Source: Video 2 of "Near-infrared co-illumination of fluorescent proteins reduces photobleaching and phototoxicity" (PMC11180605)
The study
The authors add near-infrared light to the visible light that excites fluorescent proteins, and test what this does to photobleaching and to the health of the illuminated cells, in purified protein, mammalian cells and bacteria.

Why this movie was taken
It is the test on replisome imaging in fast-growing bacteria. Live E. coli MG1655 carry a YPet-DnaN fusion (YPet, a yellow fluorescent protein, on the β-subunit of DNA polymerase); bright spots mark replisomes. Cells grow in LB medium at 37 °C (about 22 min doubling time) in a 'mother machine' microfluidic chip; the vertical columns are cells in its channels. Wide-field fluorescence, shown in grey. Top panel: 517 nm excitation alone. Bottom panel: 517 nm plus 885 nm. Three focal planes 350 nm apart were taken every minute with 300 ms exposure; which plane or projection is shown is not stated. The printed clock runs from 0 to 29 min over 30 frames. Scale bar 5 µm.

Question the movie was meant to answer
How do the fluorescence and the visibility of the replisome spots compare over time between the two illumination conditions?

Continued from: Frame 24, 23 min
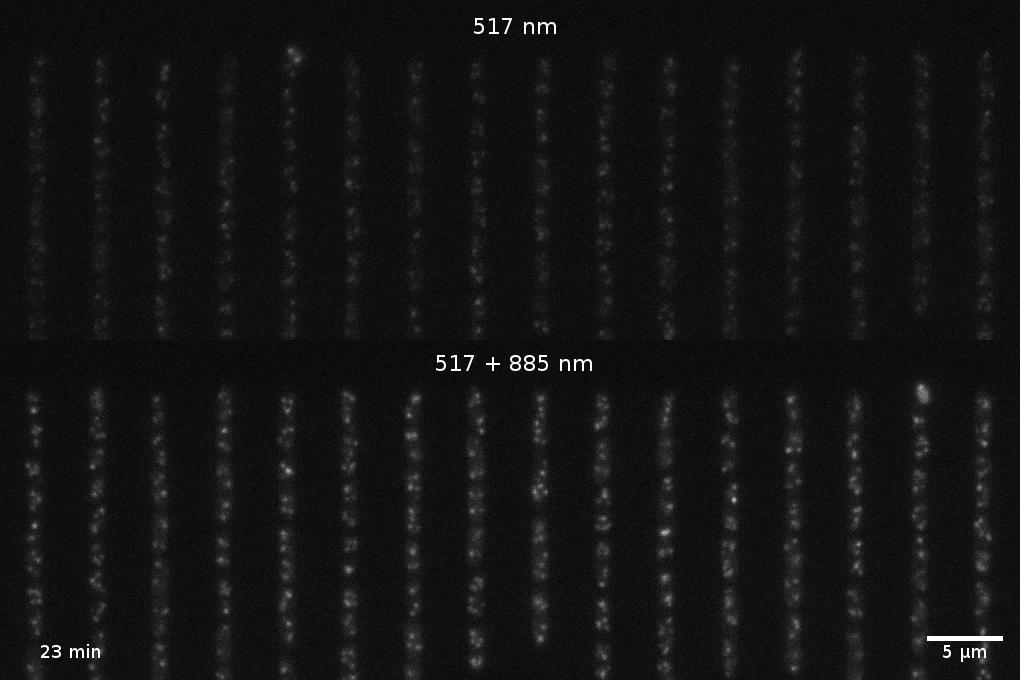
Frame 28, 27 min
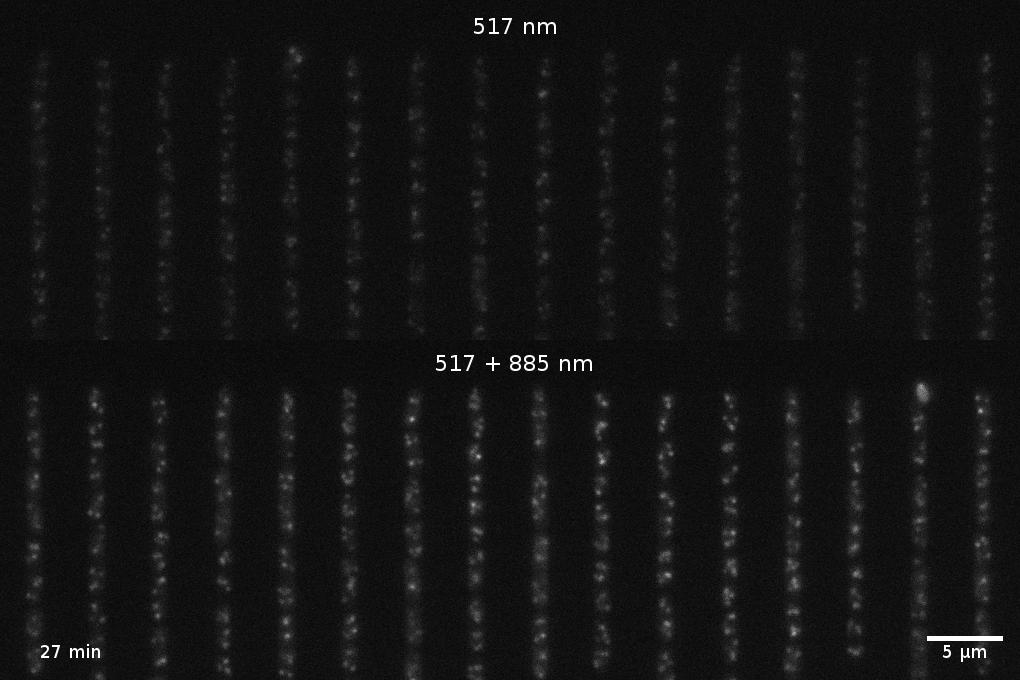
Under 517 nm alone, YPet-DnaN sits at its low plateau: overall brightness barely changes over four minutes, so new, matured YPet is probably replacing what each exposure destroys. Weak spots, some paired, remain in nearly all these files among a few diffuse stretches, so clamps still gather at forks. Cells also receiving 885 nm stay brighter and keep separable replisomes in most files, though a few stretches are diffuse too.

The bright cluster about 9 µm from a closed end at 23 min stays compact for about three minutes as growth carries it outward by roughly 1 µm, and dims clearly only at 27 min. In earlier work single clamps stay on E. coli DNA for about 195 s [PMC4284645], so many of its clamps could have been exchanged while the cluster held together. Tight spots appear elsewhere while population brightness holds, which fits forks regrouping or changing focus better than bleaching.

Growth still looks alike. One combined-light file lengthens by roughly 2 µm to the edge of view, near the expected 13%. A file in each condition loses its outer cells between 25 and 26 min, then starts lengthening again, so neither illumination visibly slows growth on this timescale.

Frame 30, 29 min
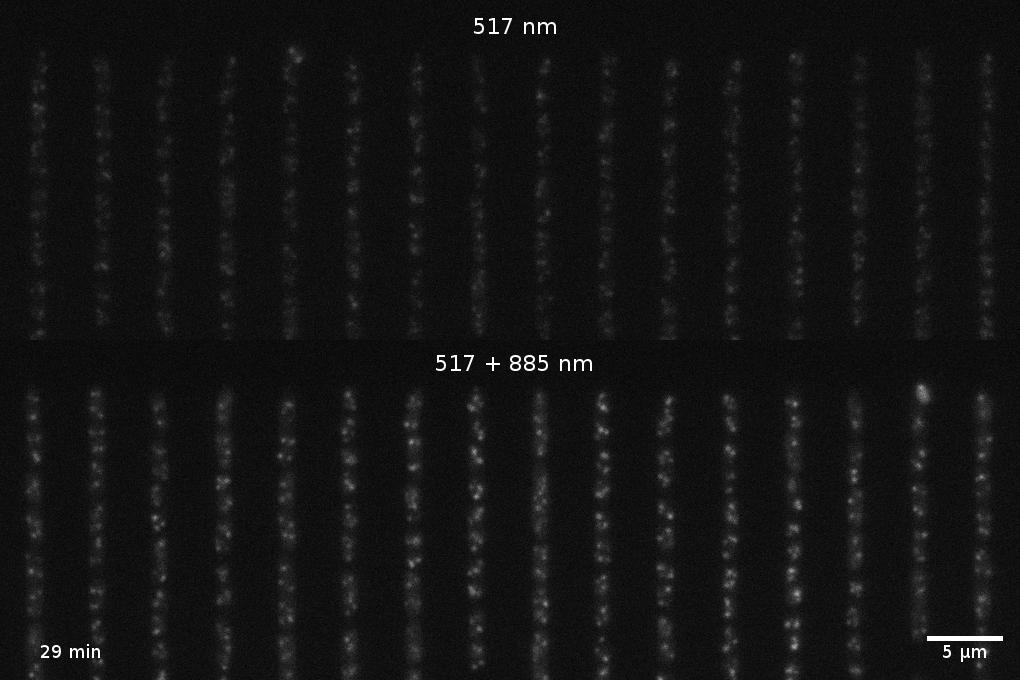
The movie ends with YPet-DnaN near its low plateau under 517 nm alone, at just under 30% of its start: brightness hardly changes, and weak spots, some paired, show clamps still clustered in nearly all files. Cells also receiving 885 nm keep about 70% of their fluorescent YPet, so their replisomes stay readable. Because the two populations began about equally bright, 885 nm probably slows YPet destruction rather than simply boosting emission; the dark-state mechanism remains untested here.

Replisomes under combined light keep regrouping. About 11 µm from one closed end, a hazy stretch resolves into compact spots within two minutes, probably as forks enter focus or clusters separate.

Growth persists too: a file under 517 nm alone lengthens by about 1.1 µm, matching the expected 6–7%. Files in both conditions shorten, one under combined light within the last minute, probably by expelling cells. Over this half hour, bleaching has cost replisome visibility without an evident growth penalty, but subtler or later light damage cannot be excluded.

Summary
E. coli replisomes load β clamps onto DNA at replication forks, so YPet-DnaN gathers into spots above a haze of unbound clamps. Bleaching removes fluorescent YPet, while growing cells keep making new fusion protein and dilute the old. Both populations began equally bright and densely dotted at 0 min. Under 517 nm alone, every file had lost about 15% of its signal by 1 min, a quarter by 2 min and half by 6 min; the loss then slowed and settled just under 30% by about 20 min. Spots and haze faded in proportion, and faint spots stayed nearly as numerous as at the start, so clamps remained clustered at forks. Cells also receiving 885 nm lost about 4% in the first minute, kept about 70% to 29 min and held separable replisomes.

Both populations elongated by about 3.4% per minute, a doubling time near 21 min, with no slowing under 517 nm alone; sudden shortening probably reflected expelled cells. Replisome groups moved outward with growth and could often be followed for several minutes, while spots within them regrouped. Undiminished spot density beyond one doubling implies that new replication rounds began under combined light, and probably under 517 nm alone too.

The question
The movie answers the visibility question clearly. From matched brightness at 0 min, 517 nm alone leaves about 60% of the YPet signal at 4 min, 40% at 10 min and just under 30% at 19 and 29 min. With 885 nm the values are about 90%, 80%, 73% and 70%. What 517 nm alone costs is the strength of each spot above camera noise, not its contrast against the cell's own haze. Bleaching is the best explanation, because growth is the same in both.

The answer is only partial for bleaching rate, since synthesis refills both populations, and for mechanism. Growth shows no cost here, but half an hour of one field per condition cannot exclude subtle or delayed photodamage. In the paper's separate colony movie, cells under 517 nm alone nearly stop growing after about 30 min, while those also given 885 nm and the control reach about 2.5 times their starting area by 92 min, so damage is possible under other conditions.

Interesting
1. Replisome spots alternate between compact and diffuse within one to two minutes, although the broader pattern of groups stays recognisable for ten minutes or more. Forks may pair and separate as the nucleoid moves, or simply change focus. Confidence that the pattern changes is high, but low for the cause. Faster full z-stacks with a second replisome protein and a labelled origin would test it.

2. The low plateau under 517 nm alone probably marks a balance between bleaching and newly matured YPet-DnaN. Spots level off as well as haze, so cell autofluorescence cannot be the whole explanation, but with the first-minute loss rate a single-rate balance predicts a plateau nearer 20%, so part of the YPet may bleach more slowly. Confidence is moderate. Blocking translation should remove the plateau, although it would also disturb replication; changing the exposure interval should shift it.

3. A bright, irregular body stays at the closed end of one file in each condition throughout, while neighbouring cells grow. Under 517 nm alone it keeps fading to about 36% without the early levelling of the cells, as expected if it makes no new YPet; with 885 nm it keeps about 76%. It could be a dead cell, a protein aggregate or autofluorescent debris. Confidence is high that it persists and low about its identity. Phase contrast, a dead-cell stain and spectral imaging would distinguish these.

